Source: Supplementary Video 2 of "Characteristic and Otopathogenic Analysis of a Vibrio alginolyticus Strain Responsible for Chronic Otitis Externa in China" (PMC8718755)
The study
The authors identify and characterise the bacterial strain, then expose cultured ear cells and cochlear explants from rat pups, and a cochlear cell line (HEI-OC1), to medium conditioned by it, to examine what its secreted products do to them.

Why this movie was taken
It is the treated half of a wound-healing migration assay; a companion movie shows keratinocytes in normal medium. Keratinocytes grown from eardrums (tympanic membranes) of postnatal day 3 Sprague-Dawley rats were cultured to confluence on both sides of a two-well culture insert. Removing the insert left a cell-free gap. The cells were then kept in fresh medium mixed 1:1 with filtered bacterial supernatant. Single panel, phase contrast, 4x objective, no fluorescent marker; grey levels show cells and gap edges only. Images were taken at about 1 h intervals over about 24 h; the yellow clock reads h:min:s. Scale bar 1000 µm.

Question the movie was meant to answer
How do the keratinocyte sheets and the gap between them behave over a day in bacteria-conditioned medium?

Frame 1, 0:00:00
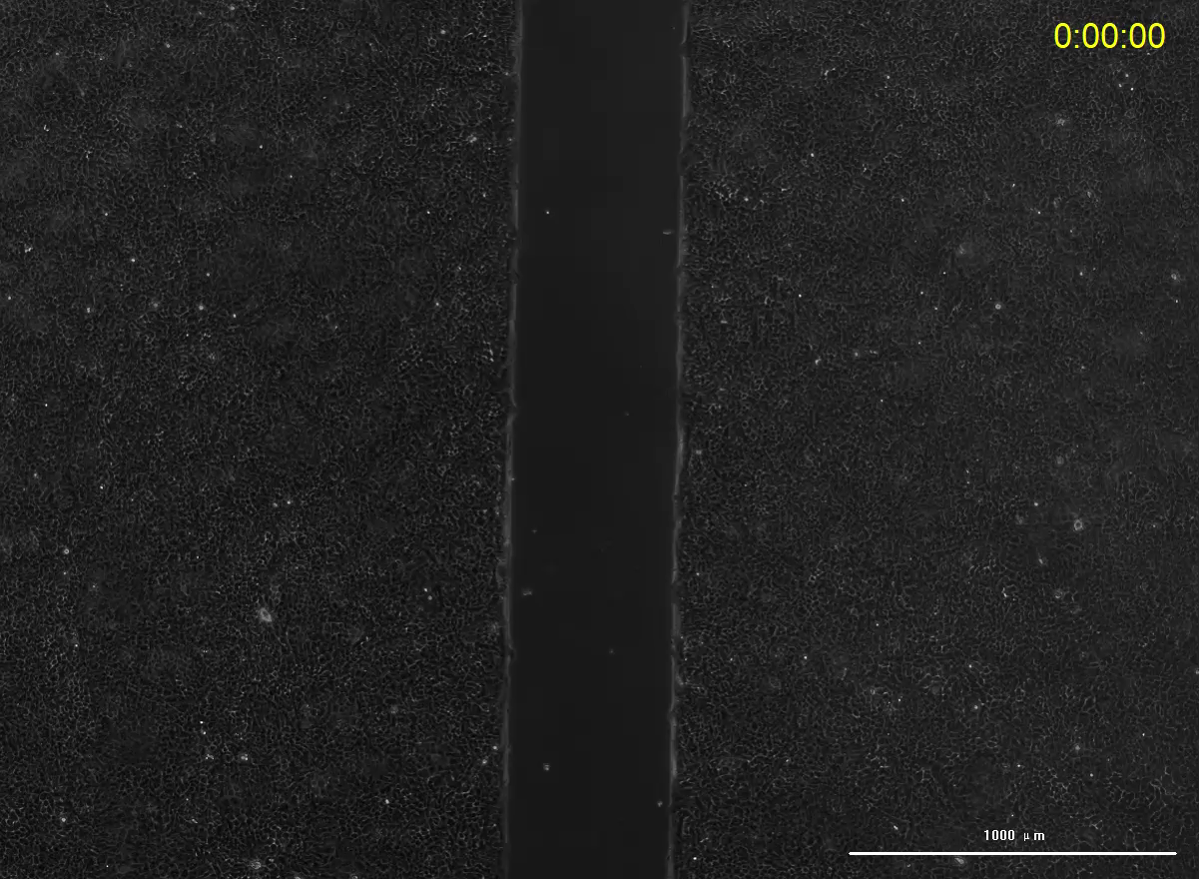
Two sheets of eardrum keratinocytes face each other across a cell-free strip. In the eardrum these cells form the outer epithelium, which migrates outward continually and leads closure of perforations. In other keratinocyte cultures, a newly freed edge makes border cells loosen their contacts, push out actin-driven lamellipodia and grip the substrate through integrins, while cadherin and desmosome junctions let them pull the rows behind along. Over a day, closure depends mostly on this crawling, with some help from spreading and division. Because an insert made the gap rather than a scratch, few cells should be torn and the substrate should be intact. The experiment asks whether products secreted by the Vibrio, without the bacteria themselves, leave that programme working, slow it, or damage the cells; proteases or toxins are plausible agents, but untested here.

At time zero the sheets are confluent and look healthy: small, tightly packed cells form a continuous mosaic up to both borders, with only scattered bright, rounded cells or debris. The gap is about 500 µm wide and almost empty. Its margins are still straight, moulded by the insert wall, and no leader cells have broken out, so migration has not visibly begun and any toxic effect is not yet apparent.

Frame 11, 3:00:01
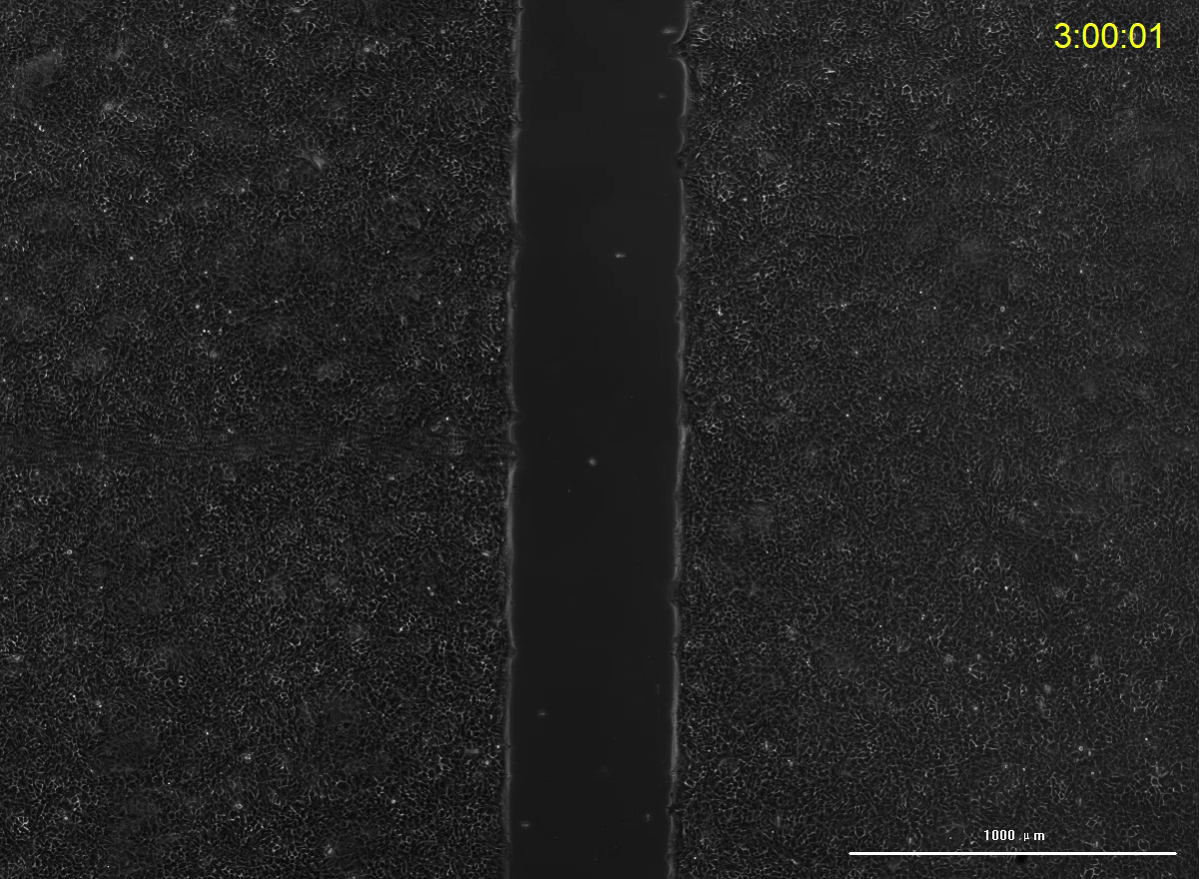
The keratinocyte sheets have hardly entered the gap, but a few border cells are already taking the lead. After three hours the gap is still about 510 µm wide and both sheets are continuous. In many keratinocyte cultures border cells extend lamellipodia within the first few hours, but a lag is also common. The untreated companion gap has already narrowed by about 30 µm, so this slow start may be a first sign of inhibition.

Near the upper end of the right border, cells have lengthened into a tapered tuft whose tip has moved out by roughly 20 µm, and a smaller step is starting on the left. The margins between such points stay within a few micrometres of where they began. The shallow bays therefore form because points move out, not because the cells between them pull inward; the cells at the tips are probably crawling and hauling neighbours into line behind them. Cell outlines are brighter in phase contrast within both sheets, but they brighten just as much in the untreated companion, so this says little about toxins or junctions. No widespread detachment is visible.

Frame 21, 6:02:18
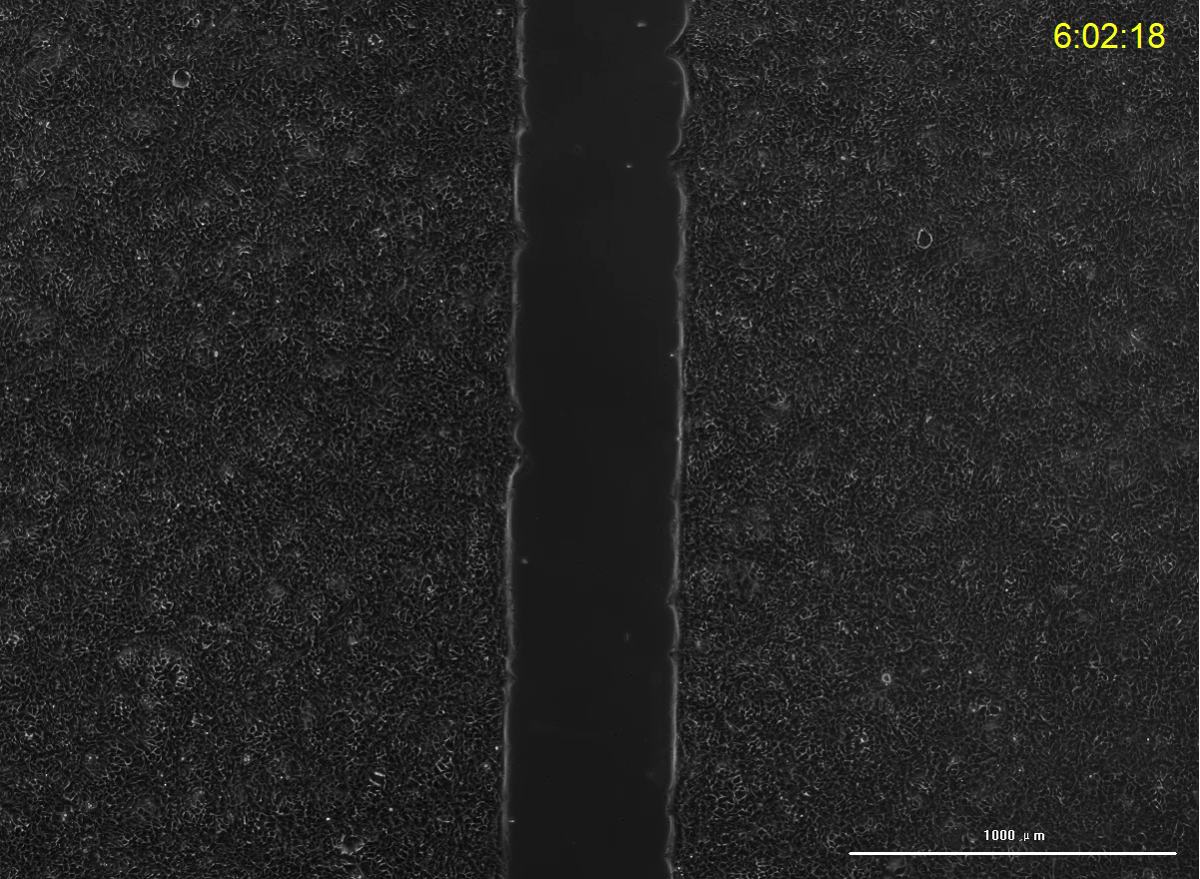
The keratinocytes at a few border points keep creeping into the gap while the rest of the margin stays put. At six hours the gap still averages about 505 µm, but two upper right points and the stepped notch on the left now stand roughly 25–30 µm ahead of their starting positions. The bays look deeper because these points have advanced; their floors have not retreated. Cell rows within about 400 µm of each border have also shifted some 5 µm toward the gap relative to deeper tissue. That fits border cells crawling and pulling on the rows behind, and argues against a sheet contracting away from the gap. The untreated companion has already lost about 75 µm of gap, so the treated fronts are clearly slower.

Well behind both borders, a few small, bright-rimmed rings roughly 40–50 µm across have appeared. At least two were already visible an hour earlier in the same places, so they are not drifting debris. They may be tiny openings, blisters of lifted cells or loose surface cells. A similar ring sits in the untreated sheet at this time, so they are not good evidence of damage by bacterial products. Elsewhere the cells remain continuous.

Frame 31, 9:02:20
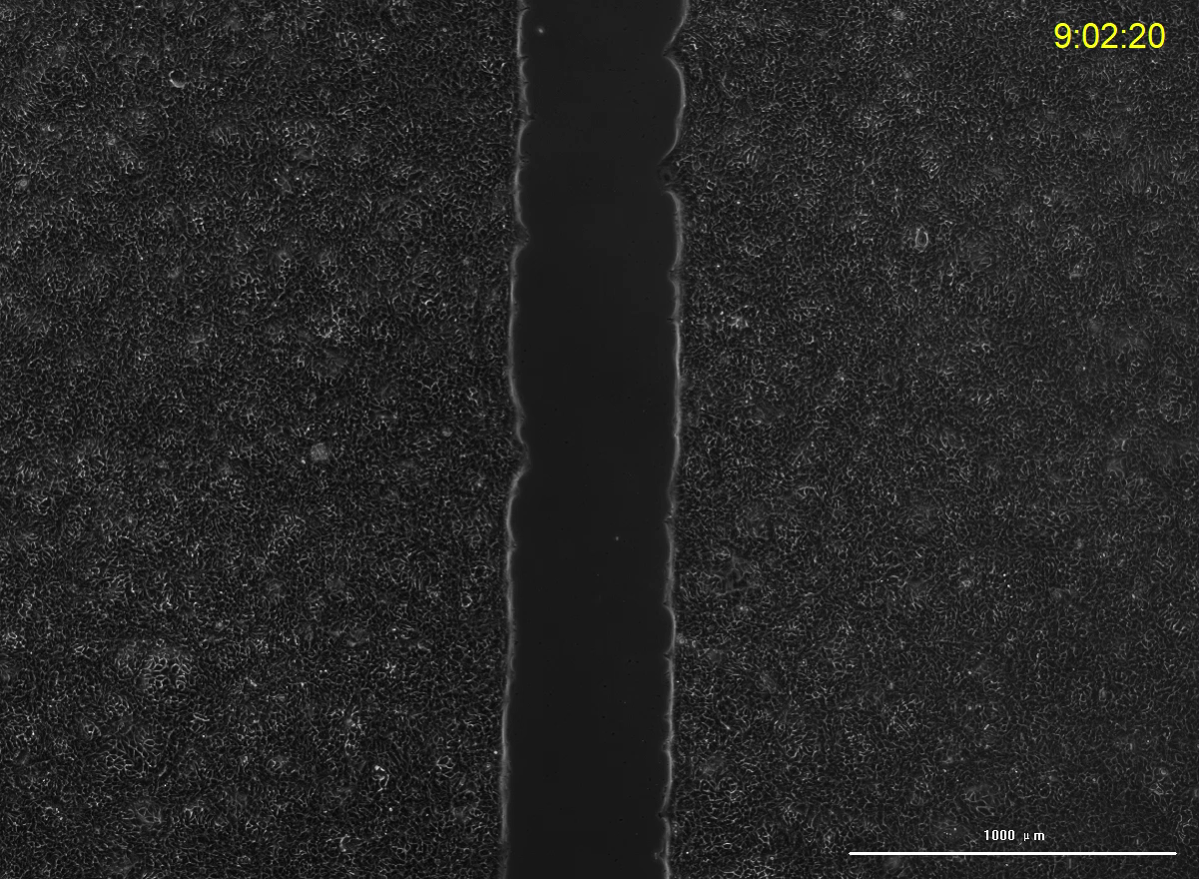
The keratinocyte borders are still protruding only at scattered points, and the sheets are not migrating as fronts. The gap is still about 490–500 µm wide on average. The larger upper right point and the step on the left have each gained roughly 20–25 µm since six hours, while the arcs beside them have barely moved. At the upper right tip the cells are broad, flat and almost free of the bright phase halo, so they are probably spreading and crawling, though actin is not shown. Rows within about 400 µm of both borders have crept another 5–7 µm toward the gap, consistent with the points pulling on the sheet. In other epithelia a contractile cable makes inward-curving bays advance (PMC4510701); here the bays lag, so such a cable does not seem to be driving closure.

The sheets remain continuous. My reading of the rings as possible openings in the sheet is weakened, at least as spreading holes: one disappeared within an hour, and the two clearest have narrowed or broken into crescents. In the left sheet, a patch about 150 µm across with enlarged, bright cell outlines, visible since about five hours, has sharpened in place, perhaps as a low dome or through local rounding. By nine hours the untreated companion has lost about a third of its gap, so migration here is markedly slower.

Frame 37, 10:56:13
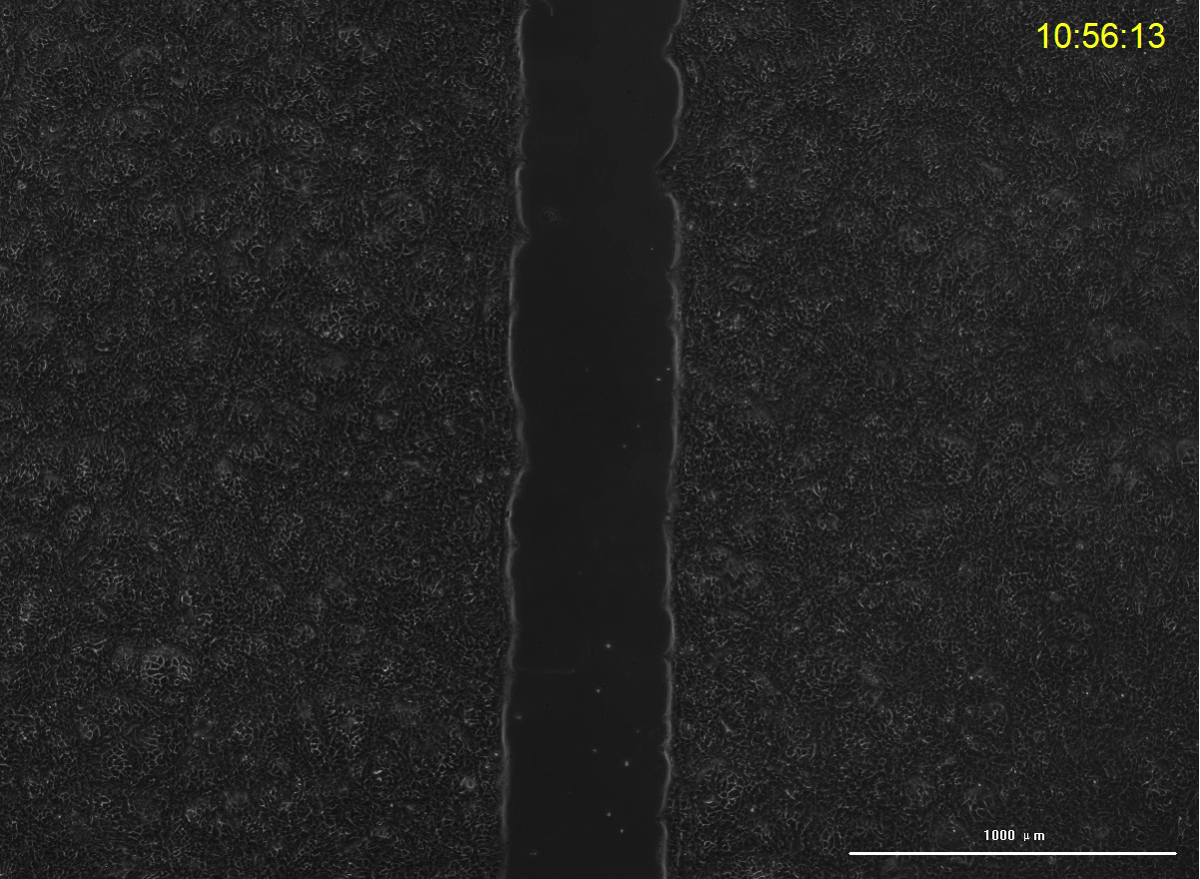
The keratinocyte sheets remain almost stalled. Over nearly two hours both borders keep almost the same outline and the gap stays close to 490 µm wide. Only the upper right point may have edged out, by about 10–15 µm, and its tip looks smoother. Weak motility of most border cells would explain this, as would firm attachment or stiffness in the rows behind that the few crawling cells cannot overcome.

About ten small specks now lie in the gap, where there were one or two at nine hours. Their positions differ between hourly images, so they are loose rather than crawling cells. They may be shed cells or fragments, or precipitate from the medium, and no matching holes have opened in the sheets.

The two clear rings have gone and left continuous cells, which argues further against spreading holes. Cell outlines have also softened, with no detachment. The untreated sheets soften in the same images, so a shared change of focus or illumination explains this better than any change in the junctions.

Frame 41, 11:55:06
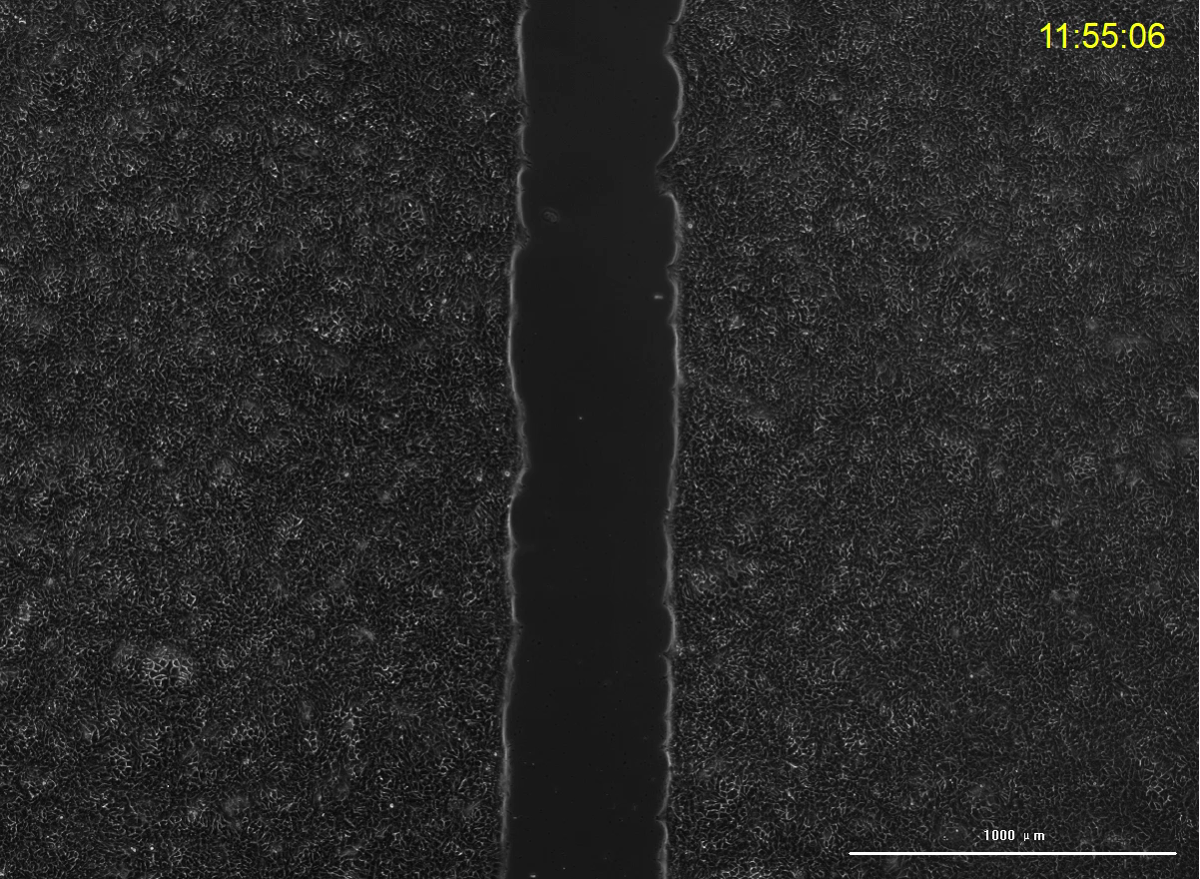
The keratinocyte sheets are still almost stalled at the half-day mark: in the past hour both borders hold their positions to within a few micrometres, and the gap averages about 485 µm. On the lower right border a small bay looks more sharply cut, but its floor has not moved back, so this is crisper contrast and not contraction or retraction. The points that moved out earlier keep their lead, which suggests their cells have gripped the substrate and are not sliding back.

Most specks have left the gap and the sheets remain continuous, so the specks were loose material and do not show progressive cell loss. Cell outlines are crisp again across both sheets at once, as they are in the untreated companion, which fits focus or illumination and not contacts loosening and resealing. Outline brightness is therefore a poor guide to junction health here. The treated gap has lost only about 5% of its width, whereas the untreated one had lost about a third three hours earlier. Impaired motility without obvious killing remains the best reading.

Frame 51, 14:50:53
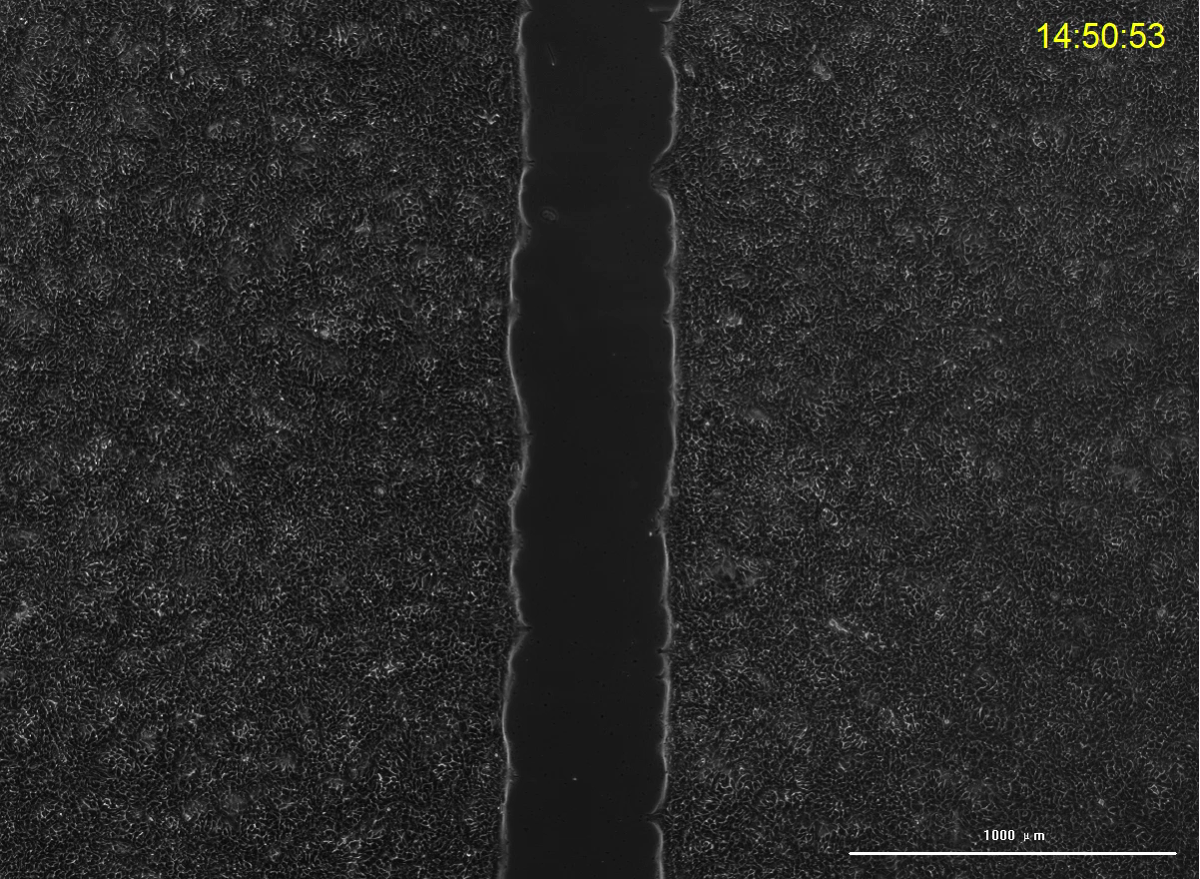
The keratinocytes are still not closing the gap as sheets, but a few more border points have begun to creep outward. By nearly fifteen hours the upper right point, a lower right point and a lower left point have each gained about 15–25 µm, roughly 5–8 µm/h. Most arcs between them have gained only about 5–15 µm, so the gap averages about 470 µm. Cells at these points therefore probably keep traction and crawl, while weaker motility elsewhere, or the resistance of the rows they must drag, holds the rest back. The bays on the lower right keep their shape and move slowly outward, so there is no retraction. The untreated sheets have by now closed over half of their gap.

In the left sheet, the patch with bright outlines, present since about five hours, lasted until 12:55 and then vanished by 13:55, leaving continuous cells. So abrupt a loss after some eight hours does not look like progressive rounding or loosened contacts. It may have been a raised dome that flattened, or a loose layer that lifted away. With both sheets intact, impaired migration still fits better than widespread killing.

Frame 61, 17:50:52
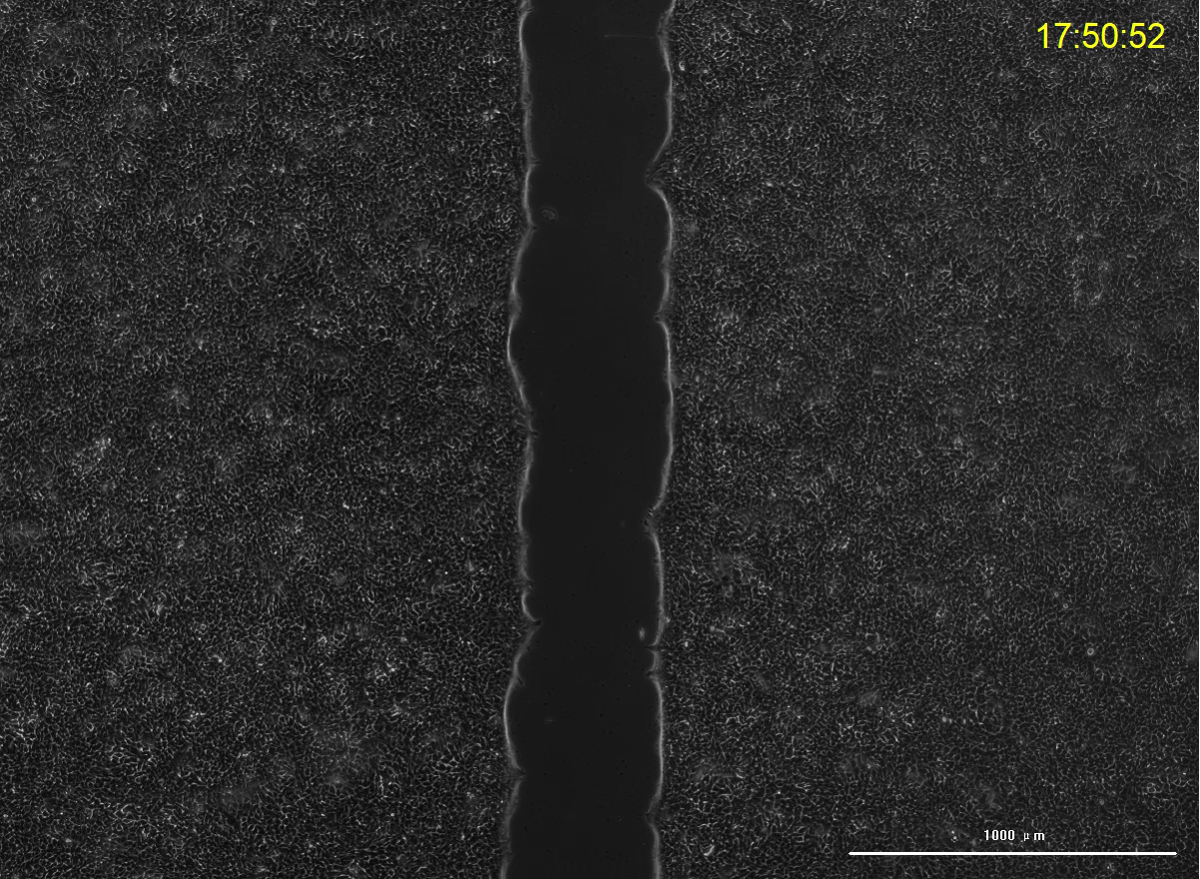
The keratinocyte borders are now advancing along longer stretches, so the sheets have started a slow, uneven closure. Over three hours many arcs gain about 10–20 µm along with their points, and the lower left margin gains up to about 30 µm, or roughly 10 µm/h at most, though two left bays still hardly move. The gap narrows to about 400–475 µm across most of its length, and to roughly 350–380 µm between some opposing points. Probably more border cells are gaining traction and drawing the arcs between them along. A contractile edge cable could help, since along an inward-curving bay it pulls the margin toward the gap (PMC4510701), but actin is not visible here.

Recognisable cell clusters about 400 µm and more behind the left border stay almost in place, while rows nearer both borders creep about 5 µm forward. The advance therefore comes mainly from border rows spreading or stretching, with followers drawn along, rather than from the whole sheet sliding. The sheets remain continuous despite a faint ring-like outline in the right one, so the cells are slow but keep their cohesion. The untreated sheets have closed about 70% of their gap by now. They also quicken after about fifteen hours, so the pickup here need not mean recovery from a toxin.

